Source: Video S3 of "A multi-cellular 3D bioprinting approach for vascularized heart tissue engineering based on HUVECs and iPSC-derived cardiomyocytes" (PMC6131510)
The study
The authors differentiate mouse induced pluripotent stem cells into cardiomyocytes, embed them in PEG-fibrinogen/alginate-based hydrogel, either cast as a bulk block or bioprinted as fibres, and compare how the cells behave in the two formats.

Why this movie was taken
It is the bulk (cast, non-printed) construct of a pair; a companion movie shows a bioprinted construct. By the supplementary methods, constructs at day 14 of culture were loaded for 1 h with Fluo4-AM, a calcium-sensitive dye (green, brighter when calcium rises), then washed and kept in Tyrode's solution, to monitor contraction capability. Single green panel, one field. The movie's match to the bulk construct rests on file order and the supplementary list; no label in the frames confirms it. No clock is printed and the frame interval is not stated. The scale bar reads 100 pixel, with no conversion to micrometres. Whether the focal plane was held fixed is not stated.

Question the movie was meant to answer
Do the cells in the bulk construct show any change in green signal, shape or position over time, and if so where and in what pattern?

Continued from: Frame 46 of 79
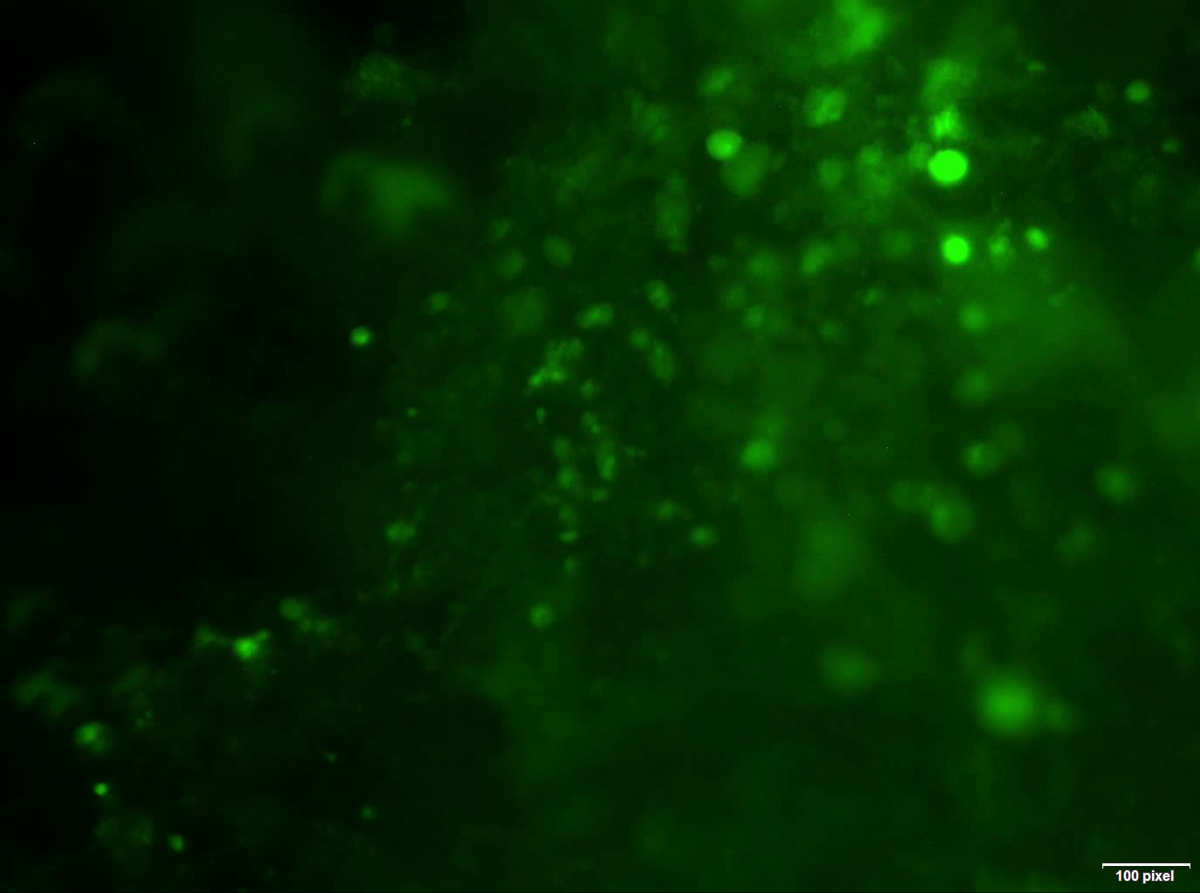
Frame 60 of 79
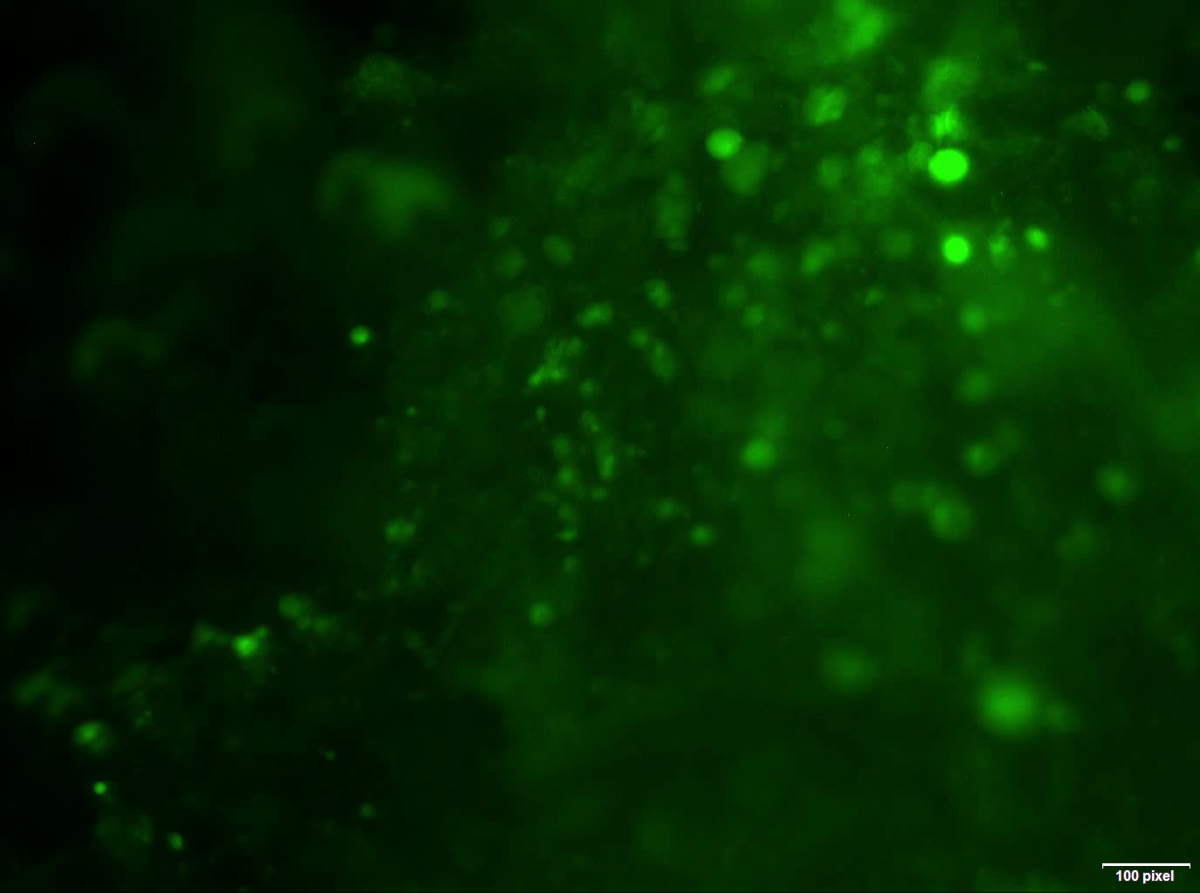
The two groups of cells move toward beating together. The cell-rich region contracts at frames 52–53 and 59–60, and the edge at 47, 53 and 59. Because the edge cycle is shorter, its flash falls about a frame and a half after the first cell-rich beat, one frame after the next, and almost with the last. By then both regions brighten and pull at once.

Each cell-rich beat has the same form: calcium rises by about 4–5%, the cells are drawn toward the uppermost bright cell within one or two frames, then they slide back over two or three and rest while small bodies sharpen. A quick pull with slower recoil is the shape of a cardiac twitch. Alignment could mean that the groups are beginning to entrain, mechanically through the gel or electrically, but a faster rhythm catching up with a slower one would give the same near-coincidence by chance. The resolved cells still show no separate transient, and the brightest may be too close to saturation to report one.

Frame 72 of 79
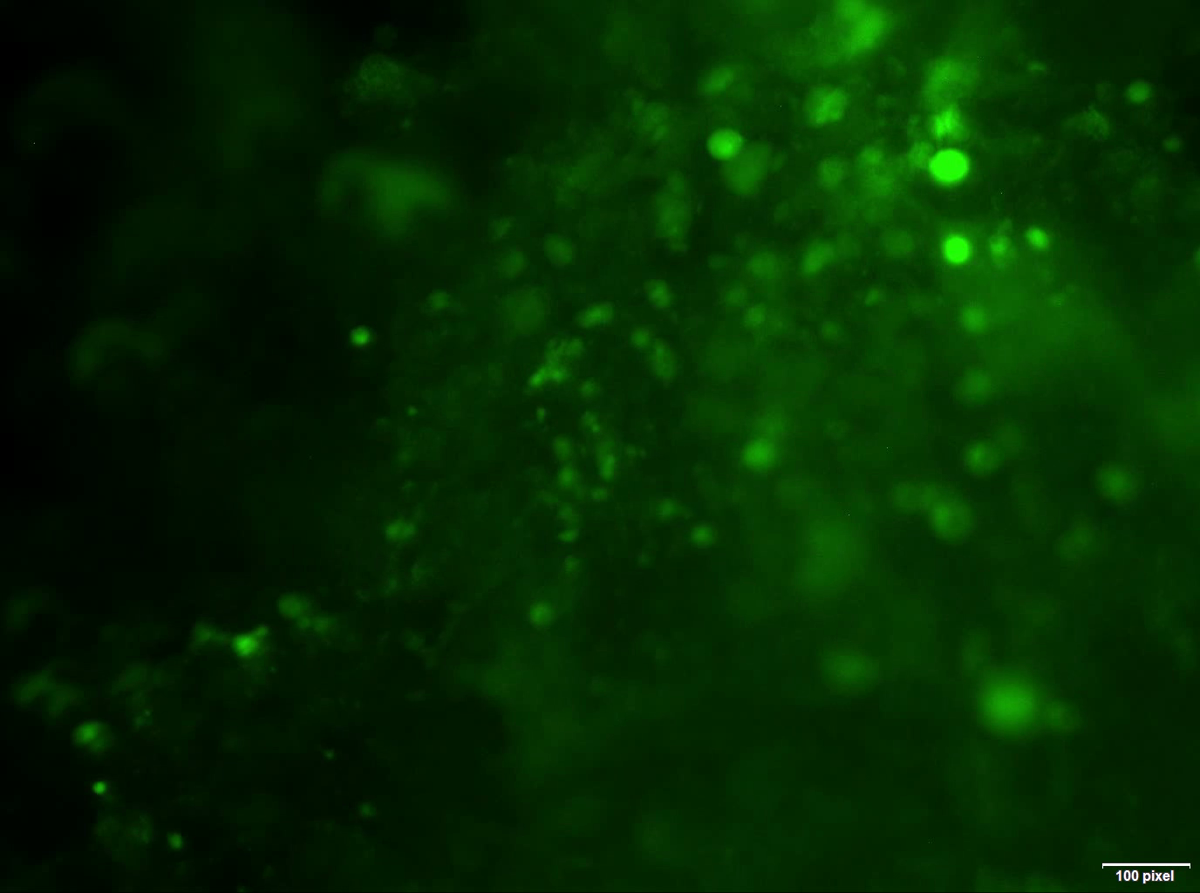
Both groups of cells now beat nearly together, at frames 65–66 and again at 72. The cell-rich haze brightens by about 4–5% and the edge gel by almost a fifth. Cells in both places are drawn the same way, by about a tenth of a cell diameter, while the uppermost bright cell moves much less. They slide back over the next two or three frames and rest, when small bodies look sharper.

The edge interval has lengthened to about 6.2–6.6 frames, close to the cell-rich rhythm, so the onsets stay within about a frame. That is a little more than chance crossing predicts and hints at entrainment. In other work, two cardiac spheroids not touching but sharing a movable surface beat in synchrony (PMC8313529), so coupling through the elastic gel is plausible here. Two beats are too few to establish it, and the edge rhythm could simply have slowed. No resolved cell can yet be named as a source of either transient.

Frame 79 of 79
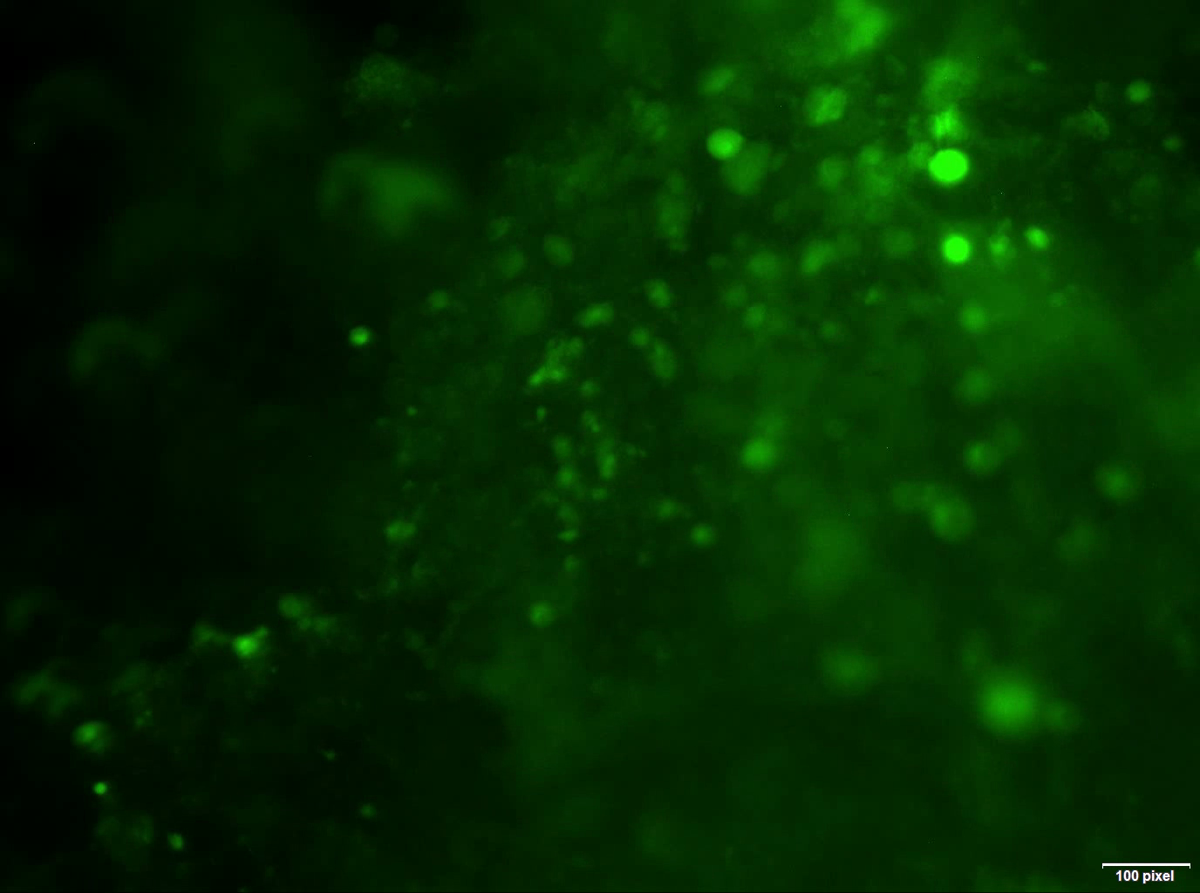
The cells relax after the beat at frame 72, rest, and contract once more at frames 78–79, where the movie ends. In the final beat the cell-rich haze brightens again and its cells are drawn toward the uppermost bright cell. The gap between the two bright cells widens slightly as the gel relaxes and closes again by about 2% as it contracts, so the matrix shortens locally rather than moving rigidly. The edge gel flashes and pulls its clump at frame 78, up to a frame before the cell-rich region is fully drawn in, so the groups remain close but not exactly together.

Across the movie, both regions show repeated Fluo-4 rises matched to local movement. The two had different rates for much of the time, which an outside vibration or flicker cannot easily produce. Calcium-coupled beating is therefore well supported for the tissue, although its source lies in diffuse, out-of-focus signal. The sharply resolved rounded cells have shown no separable transient or shortening, and most are probably passengers.

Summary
In beating cardiomyocytes, calcium entry triggers release from the sarcoplasmic reticulum, myofilaments shorten, and pumps and exchangers restore resting calcium. This construct shows that sequence as a tissue. In the cell-rich region, diffuse Fluo-4 signal rises by about 4–6%, and up to about 10% in places early on. The cells are then drawn toward the uppermost bright cell by about a tenth of a cell diameter, and slide back over two or three frames. The cycle is about 6.6 frames. The longer, clearer phase is rest and the brief, softer phase is contraction.

A second group beats at the sparse edge. Its dim gel brightens by about 17–28% and pulls the edge clump, with a cycle of about 6 frames until frame 59. Its phase shifts against the cell-rich beat, from leading by two frames to well out of step, then to near coincidence from about frame 59 to the end. A refocus at frame 12 changes sharpness and position but does not stop either rhythm. Mostly rounded, separate cells keep their arrangement throughout.

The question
Largely answered. Fluo-4 signal changes rhythmically in both regions, with a quick rise and slower fall, and position changes with it. In the cell-rich region calcium usually leads movement by less than a frame, as also seen in other iPSC-derived cardiomyocytes (PMC5754453). Shifting or blurring a resting frame does not recreate the brightening, and two rates in one field argue against lamp flicker, vibration or tilt. Calcium-coupled beating is therefore well supported at tissue level.

The flashes are diffuse, and no resolved cell shows a separable transient or shortens visibly, so the driving cells are not identified. Rates per second cannot be given, nor the construct's format confirmed. The companion movie's regional signal shows no comparable rhythm, but it is repeatedly refocused and has many near-identical frames, so it cannot support a comparison of formats.

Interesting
1. Two groups beat at different rates before nearly aligning. They may lack effective gap-junction coupling (moderate confidence). Separate spheroids can synchronise mechanically (PMC8313529), so late entrainment through the gel is possible, but a faster rhythm catching a slower one would look similar (low confidence). Longer recording, pacing one group, and then gap-junction block or blebbistatin would separate these.

2. Calcium rises in the haze while the sharp rounded cells show none of their own. The active cells may lie deeper, while the rounded ones may be uncoupled, non-cardiomyocyte or too bright to report (low confidence in any one). Fast confocal calcium imaging with a viability dye, then troponin and connexin-43 staining of the same cells, could distinguish them.

3. After refocusing, one sparse-edge body appears to have short extensions (frames 20, 60 and 79), while most resolved cells are round. It lies beside the gel with the largest relative flashes, so spreading and contraction might go together there (low confidence), although this could be touching cells. Actin and α-actinin staining through depth, with local stiffness measurements, would test it.

